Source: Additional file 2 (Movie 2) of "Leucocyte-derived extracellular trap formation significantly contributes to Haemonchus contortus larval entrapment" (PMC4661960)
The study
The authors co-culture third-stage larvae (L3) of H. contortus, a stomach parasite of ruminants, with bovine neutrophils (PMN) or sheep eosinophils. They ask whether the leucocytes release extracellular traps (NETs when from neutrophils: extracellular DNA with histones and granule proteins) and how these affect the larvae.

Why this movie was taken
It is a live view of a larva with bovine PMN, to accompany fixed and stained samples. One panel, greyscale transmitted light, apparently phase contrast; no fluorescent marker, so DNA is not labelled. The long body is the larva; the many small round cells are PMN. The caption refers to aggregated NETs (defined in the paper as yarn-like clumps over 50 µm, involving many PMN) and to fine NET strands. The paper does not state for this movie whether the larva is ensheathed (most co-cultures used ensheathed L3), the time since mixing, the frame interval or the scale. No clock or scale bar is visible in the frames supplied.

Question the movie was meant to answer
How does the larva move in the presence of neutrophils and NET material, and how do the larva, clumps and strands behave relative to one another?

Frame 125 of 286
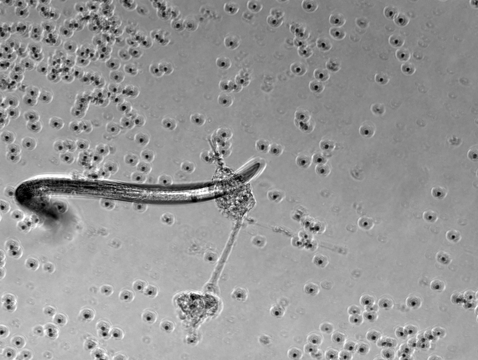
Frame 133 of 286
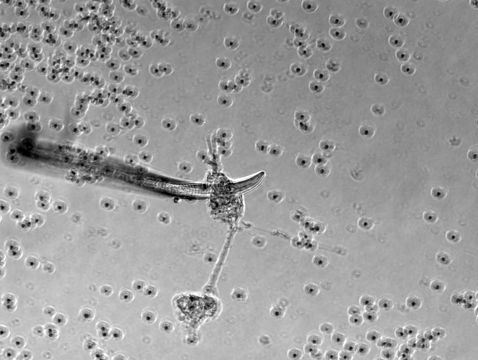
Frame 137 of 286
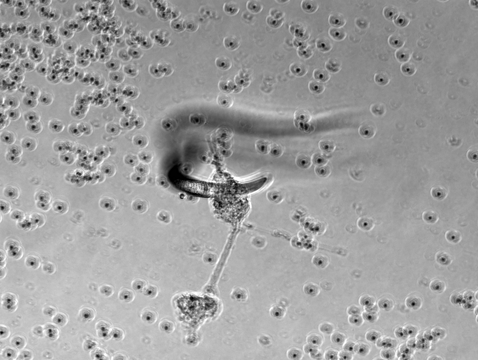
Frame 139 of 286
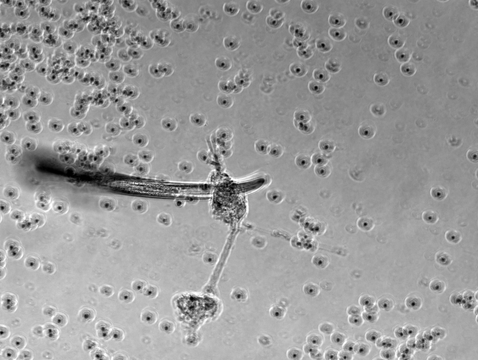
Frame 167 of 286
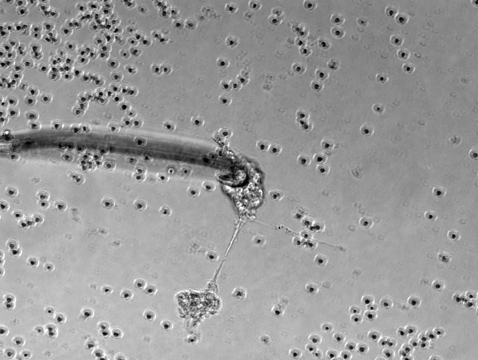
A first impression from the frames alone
The larva's trunk herds loose neutrophils into a compact group that stays compact. Seen: before about frame 115 this group is an open scatter with a lower row of separate cells. The trunk then presses over it (about 123-137 and again 147-167). By 172 the lower cells have been pushed up into a tight knot, which is still compact at 286 although the trunk lifts off repeatedly. The notes treat this as passive crowding. Its persistence suggests the cells stick to each other or to unseen material. Inference: a thrashing larva could mechanically seed neutrophil aggregates, so the parasite's own movement might help build the clumps that hold it. Simple cell-cell or cell-dish adhesion could give the same result without NETs.

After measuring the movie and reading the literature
Thrashing worm shoves a few neutrophils together
In one group of cells, a tethered, thrashing worm larva pushed about four loose neutrophils up against stationary ones and they stayed there, but the movie does not show that they bonded together or began to form an extracellular-trap clump.

No test in hand can say why the cells stay together: there is no DNA label, DNase, passive fibre or larva-free movie. What follows is one group in one movie.

The larva is held near its end by a neutrophil clump and swings its trunk across settled cells. The first reader saw a group become compact and stay so, and suggested that cells stick and that larval motion may seed clumps.

The pushing is seen. Five loose lower cells averaged 21 px from the nearest fixed upper cells at frame 118; the four found afterwards averaged 9 px at 176 and 6-7.5 px at 286. The trunk presses in from below at 124-126, 140-146 and 162-164 as they advance. Control areas hardly changed, and only 2 of 23 field tiles had more than a fifth of their cells displaced: this group's and the one holding the larva's clump.

The description needs trimming. The upper cells stayed, a doublet was left behind, and a bright round cell seems to have been lost at 150-159. The row was already being shifted: 24.2 to 17.7 px by frame 62, then a fifth cell carried in with the trunk at 60-70. Mean spacing is no proof: a control tile fell by more.

Persistence is weak evidence for adhesion. Of six passes, three moved cells inward, one slightly outward, and the last two changed nothing measurable. Packed cells were dispersed in 0 of 2 passes, but open cells moved outward in only 1 of 4, so the comparison decides nothing. The open row also held its distance between passes. Most co-cultures used sticky poly-L-lysine coverslips; this movie's surface is not stated. By eye, two or three herded cells slid among neighbours and mostly back at 194-203, arguing against rigid bonding, but my tracker lost them.

In movie 1 the larva also displaces swept cells, but compaction was not shown by measurement, and one cluster looked looser.

The paper does not discuss this; all seven figures were viewed. Fig. 5b appears to be this movie's first frame, and SEM shows neutrophils and fibres within a larval coil. Heat-killed larvae gave similar NET signal, so motion is not needed for release. The nearest opened paper is on Dirofilaria, where entrapment depended on motility.

I judge passive sweeping most likely. No clump formed, so clump-seeding is unproven.

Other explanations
These can overlap. (a) Cell-cell adhesion after contact, about 15%. For: 0 of 2 later passes dispersed them. Against: by eye two or three herded cells moved among the upper cells and mostly back at 194-203. My automatic tracker could not confirm this: it lost the two mobile cells onto neighbours, while E, F, H, A and D stayed within 1 px and L2 and L6 within 2 px. (b) Unseen DNA/NET tether, about 10%. For: that partial return; strands elsewhere in both movies. Against: no strand resolved in the group, no DNA label; reversible flow also returns cells. (c) Active migration or swarming, about 3%. Against: moves are sudden and coincide with the trunk. (d) Focus or drift artefact, under 3% for displacement, but a real problem for perceived tightness and spacing. (e) Larval motion builds the clumps that hold it, under 5%: 0 clumps formed; the holding clump is present in frame 1; heat-killed larvae gave similar total NET signal, though clump assembly was not tested separately.

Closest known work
PMC5951940 (opened, passages): nearest. Dirofilaria larvae with canine PMN; entrapment depended on motility while heat-inactivated stages still induced NETs. Same: motion matters to trapping. Differs: entrapment counts, with no pushing of loose cells in the passages read. What is left as new: one frame-by-frame instance of a larva sweeping about four loose PMN against fixed ones. PMC4661960 (opened; source): same cultures, motion treated as the thing hampered. PMC8406770 (opened, passages): Strongyloides ratti, neutrophil/DNA clusters with immune plasma; no mechanical gathering in the passages read. Abstract openings only: PMC6279769 (Ostertagia, bovine NETs), PMC8298094 and PMC7184738 (active swarming). Searches for mechanical gathering gave no direct match; they cover titles and abstracts only.

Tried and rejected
Automatic clean-frame finder: no frames returned. Dark-centre detection: halo detections from about frame 212 as focus inverts contrast, so late points were hand-seeded. Swept/untouched mask for 108-186 labelled every cell swept, so fixed control boxes and tiles were used. Template tracking through 190-213 lost the two mobile cells. Nearest-neighbour spacing rejected as proof of compaction: a control tile fell further, and crowded cells were missed in movie 1. Withdrawn: the claim in my first report that the 66-70 pass clearly spread the cells (it mixed four with five cells). Also rejected: contraction of the whole group; an undisturbed row before 115.

